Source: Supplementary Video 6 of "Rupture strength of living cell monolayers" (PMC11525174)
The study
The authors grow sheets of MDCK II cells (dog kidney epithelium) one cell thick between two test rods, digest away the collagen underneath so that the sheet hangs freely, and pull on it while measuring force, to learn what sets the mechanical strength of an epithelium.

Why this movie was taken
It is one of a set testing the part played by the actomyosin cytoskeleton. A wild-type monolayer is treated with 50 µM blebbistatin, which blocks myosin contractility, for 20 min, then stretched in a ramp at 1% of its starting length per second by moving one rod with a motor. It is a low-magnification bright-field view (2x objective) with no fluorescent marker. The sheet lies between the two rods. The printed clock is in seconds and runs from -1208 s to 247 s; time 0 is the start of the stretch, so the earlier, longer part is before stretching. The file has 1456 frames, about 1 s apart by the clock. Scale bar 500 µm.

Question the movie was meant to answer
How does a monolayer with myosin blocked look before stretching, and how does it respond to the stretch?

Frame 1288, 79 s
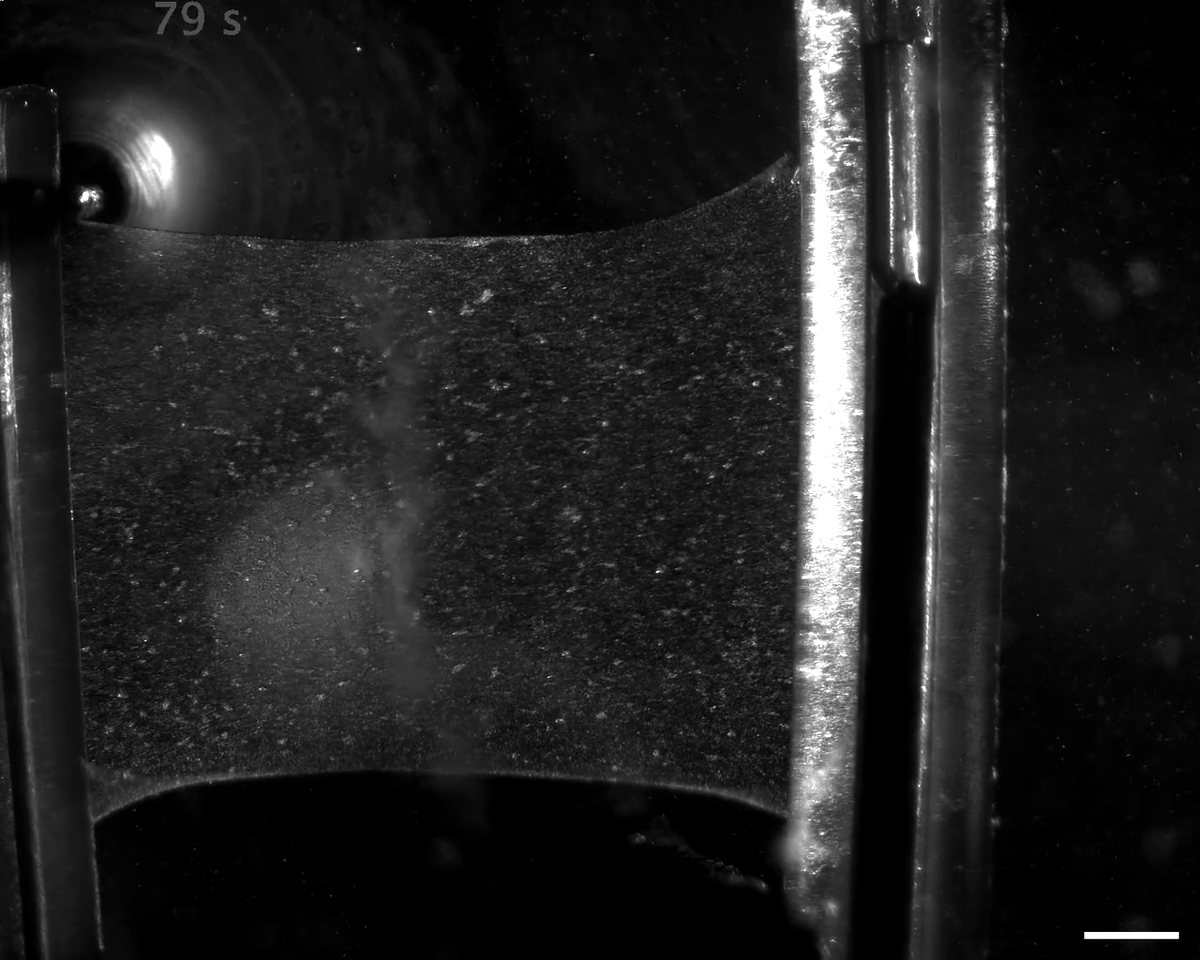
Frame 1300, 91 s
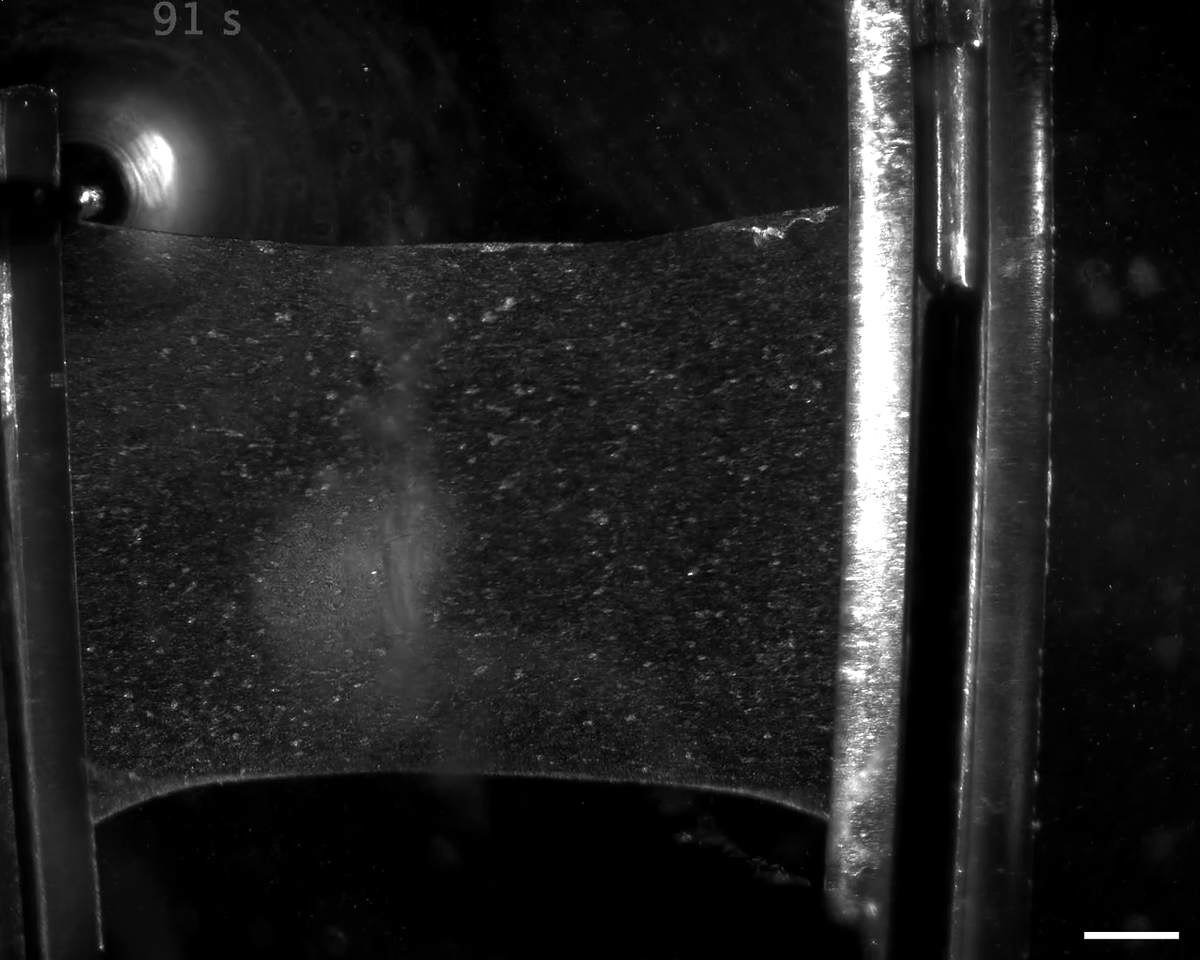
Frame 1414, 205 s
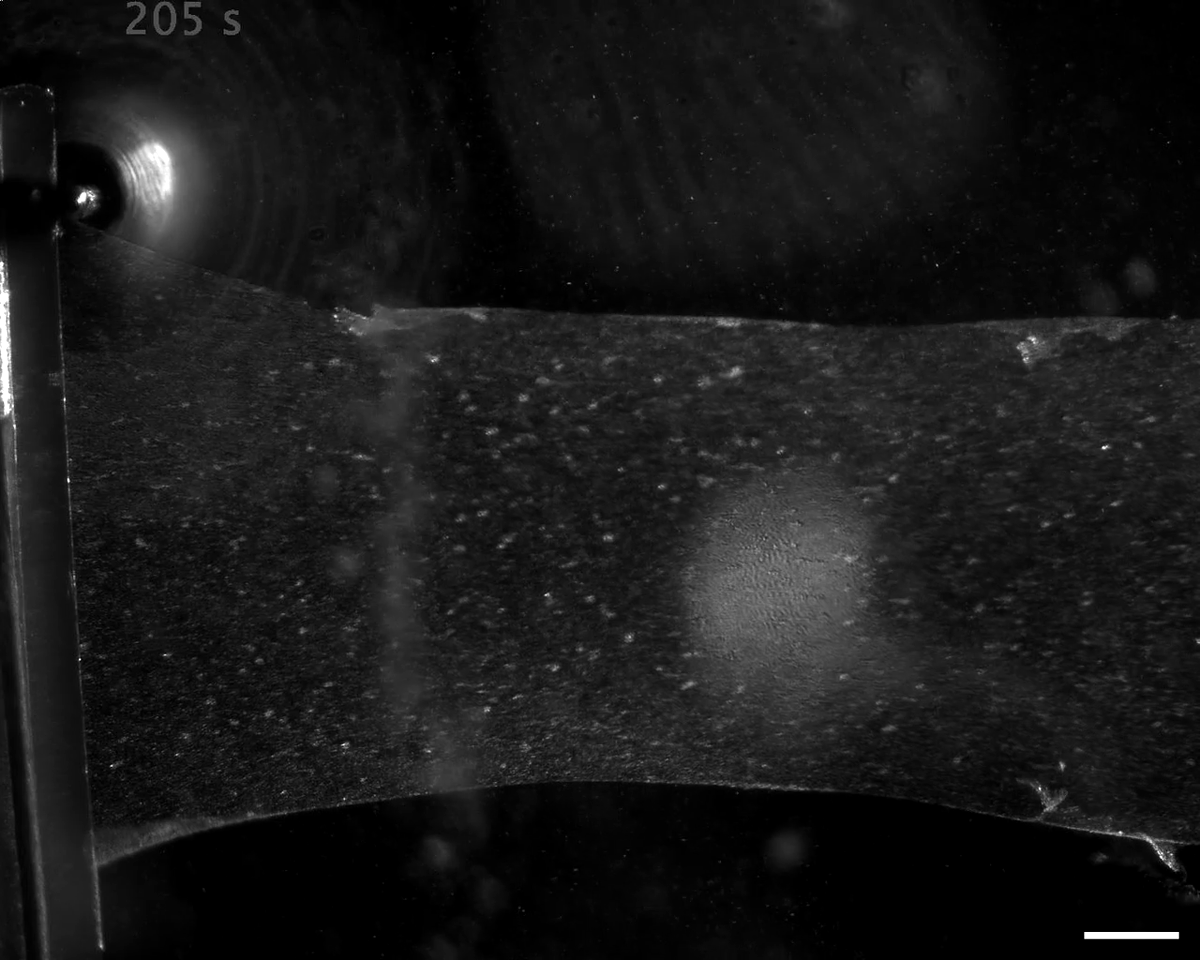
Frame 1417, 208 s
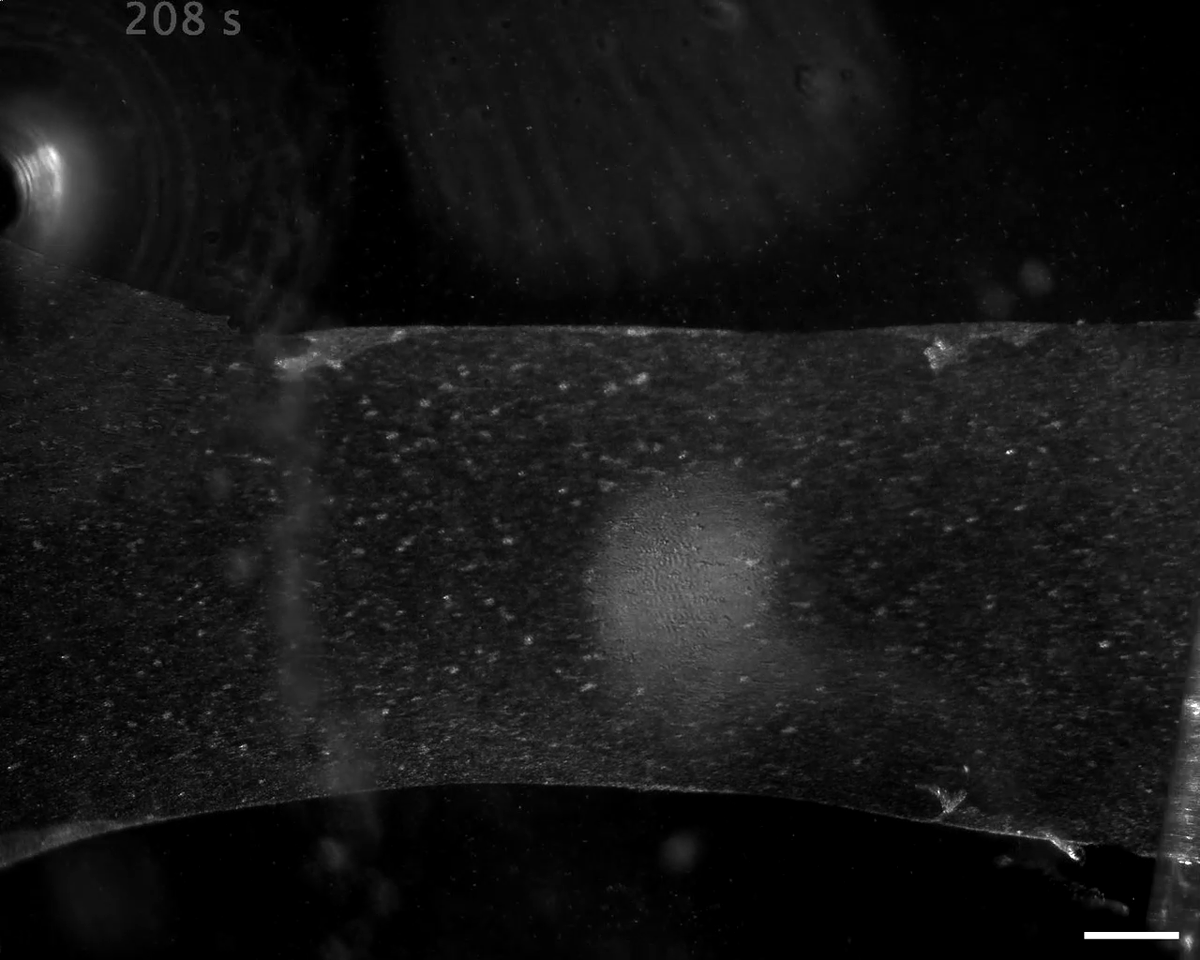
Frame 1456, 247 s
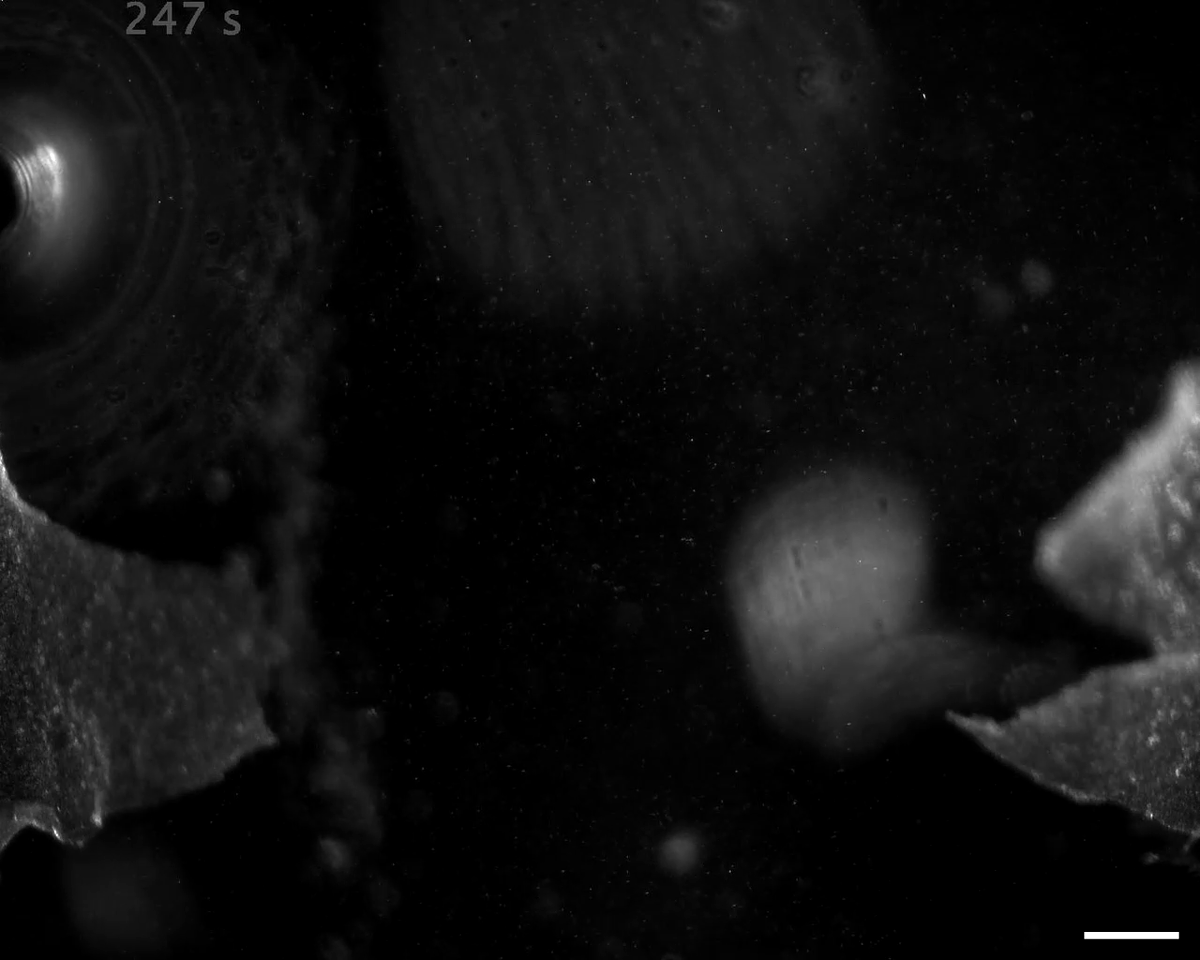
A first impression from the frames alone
The fatal tear starts afresh in the tissue of the margin, far from the notch already present at the moving rod. Seen: the upper corner at the moving rod tears at 85-88 s and then only creeps. About 90 s later a second break appears in the same margin, about 0.7 mm from the fixed rod, and this one crosses the sheet. Established: in a brittle sheet an existing notch is the favoured place for failure. Inference: cells around the first tear blunted it or shed its load, so a weaker spot elsewhere decided the rupture. This would make the monolayer fairly insensitive to notches even with myosin probably blocked. The first event may instead be mere peeling from the rod, which would concentrate little stress inside the tissue.

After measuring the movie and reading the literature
Fatal tear starts away from first corner tear
In one stretched sheet of kidney cells with myosin blocked, the corner that tore first did no further harm and the sheet failed from a separate tear near the other rod; this does not show that the tissue tolerates notches, because the first tear left no notch and no notch was tested.

What could not be tested comes first. No notch was cut, nothing was measured at a tear tip, and tracking around the first tear failed. Notch tolerance in this tissue is therefore neither shown nor refuted.

What is seen is simple. In this blebbistatin movie the upper corner of the sheet at the moving rod gives way between 85 and 88 s and springs back as a bright flap that rides along with the tissue without growing. The lower corner at the same rod also breaks harmlessly. Between 172 and 175 s another flap appears in the upper margin, about 0.7 mm from the fixed rod. It stalls for about 25 s, then runs, and the sheet is cut by 247 s. The fatal tear is a separate event, as the first reader said; 2 of 3 tears in the movie stayed harmless.

The inference does not follow. The first event left a nearly straight margin attached slightly lower on the rod, so there was no notch to be blunted. The reader's own fallback, peeling at the rod, fits better. Once a real notch formed, at about 214-223 s, it crossed the sheet within about half a minute.

Nor is the second site clearly ordinary tissue. The rod tilts, so the upper margin is stretched more. Tissue within about 0.7 mm of the fixed rod backtracks to a strip about five times shorter, against about twofold in mid-sheet, and streaks leave the rod edge. Slippage and local stretch cannot be told apart, the tracker may stick to the rod, and this zone runs along the whole rod, so it does not single out the corner. A faint speck and a tapering strip loss suggest onset at the rod, but only at about 55%.

Of five other movies, three (NS-shRNA, latrunculin, calyculin) show an early harmless tear with failure elsewhere; WT and DMSO do not. By eye, 8 of 10 early flaps in four movies stayed harmless. The other two, the second flap here and one in calyculin, became fatal, so this is a tendency in few movies, with unknown cause.

The source paper reports edge-initiated cracks with pauses, plots edge versus bulk onset and leaves propagation to future work. I could not view its Supplementary Fig. 4. What remains new is a modest caution: the first visible tear need not be the fatal one.

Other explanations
1. True notch insensitivity by crack-tip blunting or load shedding (first reader). Needed test: cut notches, or strain at the tip; neither available. For: about 90 s pass between the first and second tears; 8 of 10 early flaps stayed harmless. Against: no notch remained at the first tear; once a notch formed at about 214-223 s it crossed the sheet within about 30 s. About 10% as the explanation of this movie; not refuted as a material property.
2. Fresh nucleation within the margin at 0.7 mm. Needed test: faster frames with an unobscured corner; not available. For: the flap is first seen there, and the margin at x=85-100 barely dropped. Against: corner speck, tapered loss, no clear recoiled left half. About 45%.
3. Cells slipping off the rod instead of extreme local stretch. Needed test: a fluorescent view of the rod attachment. Both fit; about 50:50.
4. Specific to blebbistatin. Against: also in NS-shRNA, latrunculin and calyculin movies, one each. Under 5%; whether the drug changes the frequency is untested.
5. Splice or drift. Against: a check. Under 2%.

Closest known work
PMC11525174 (the source; opened) is the nearest paper and the only one opened. Same: suspended MDCK sheets, cracks mostly from free edges, runs and pauses. Left as new: only that an early tear near a rod can stay harmless while a separate tear is fatal, seen in 4 of 6 ramp movies including the main one. Seen in search lists only, not opened: PMC7650701 (notch-insensitive hydrogel; different material) and PMC12152469 (stretched freestanding fibroblast sheets; protein relocalisation, not fracture). Three title-and-abstract searches returned no study of notch sensitivity in epithelial sheets; that is a weak absence. That clamped soft sheets often fail near the clamps is general knowledge, not tested here.

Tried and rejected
Splice or camera shift as the cause of the second tear: rejected for 172-199 s. Strain map around the first tear: failed, tracking correlation dropped to 0.24-0.3 near the moving rod. Bright-pixel count at the fixed-rod corner: weak and not specific. High stretch near the fixed rod as the reason for the upper corner in particular: not supported, it is present in all six rows. A blebbistatin-only effect: rejected by three other movies. A rule that rod-side releases never seed rupture: rejected, 2 of 10 did. Corner times not resolved better than 3 s.

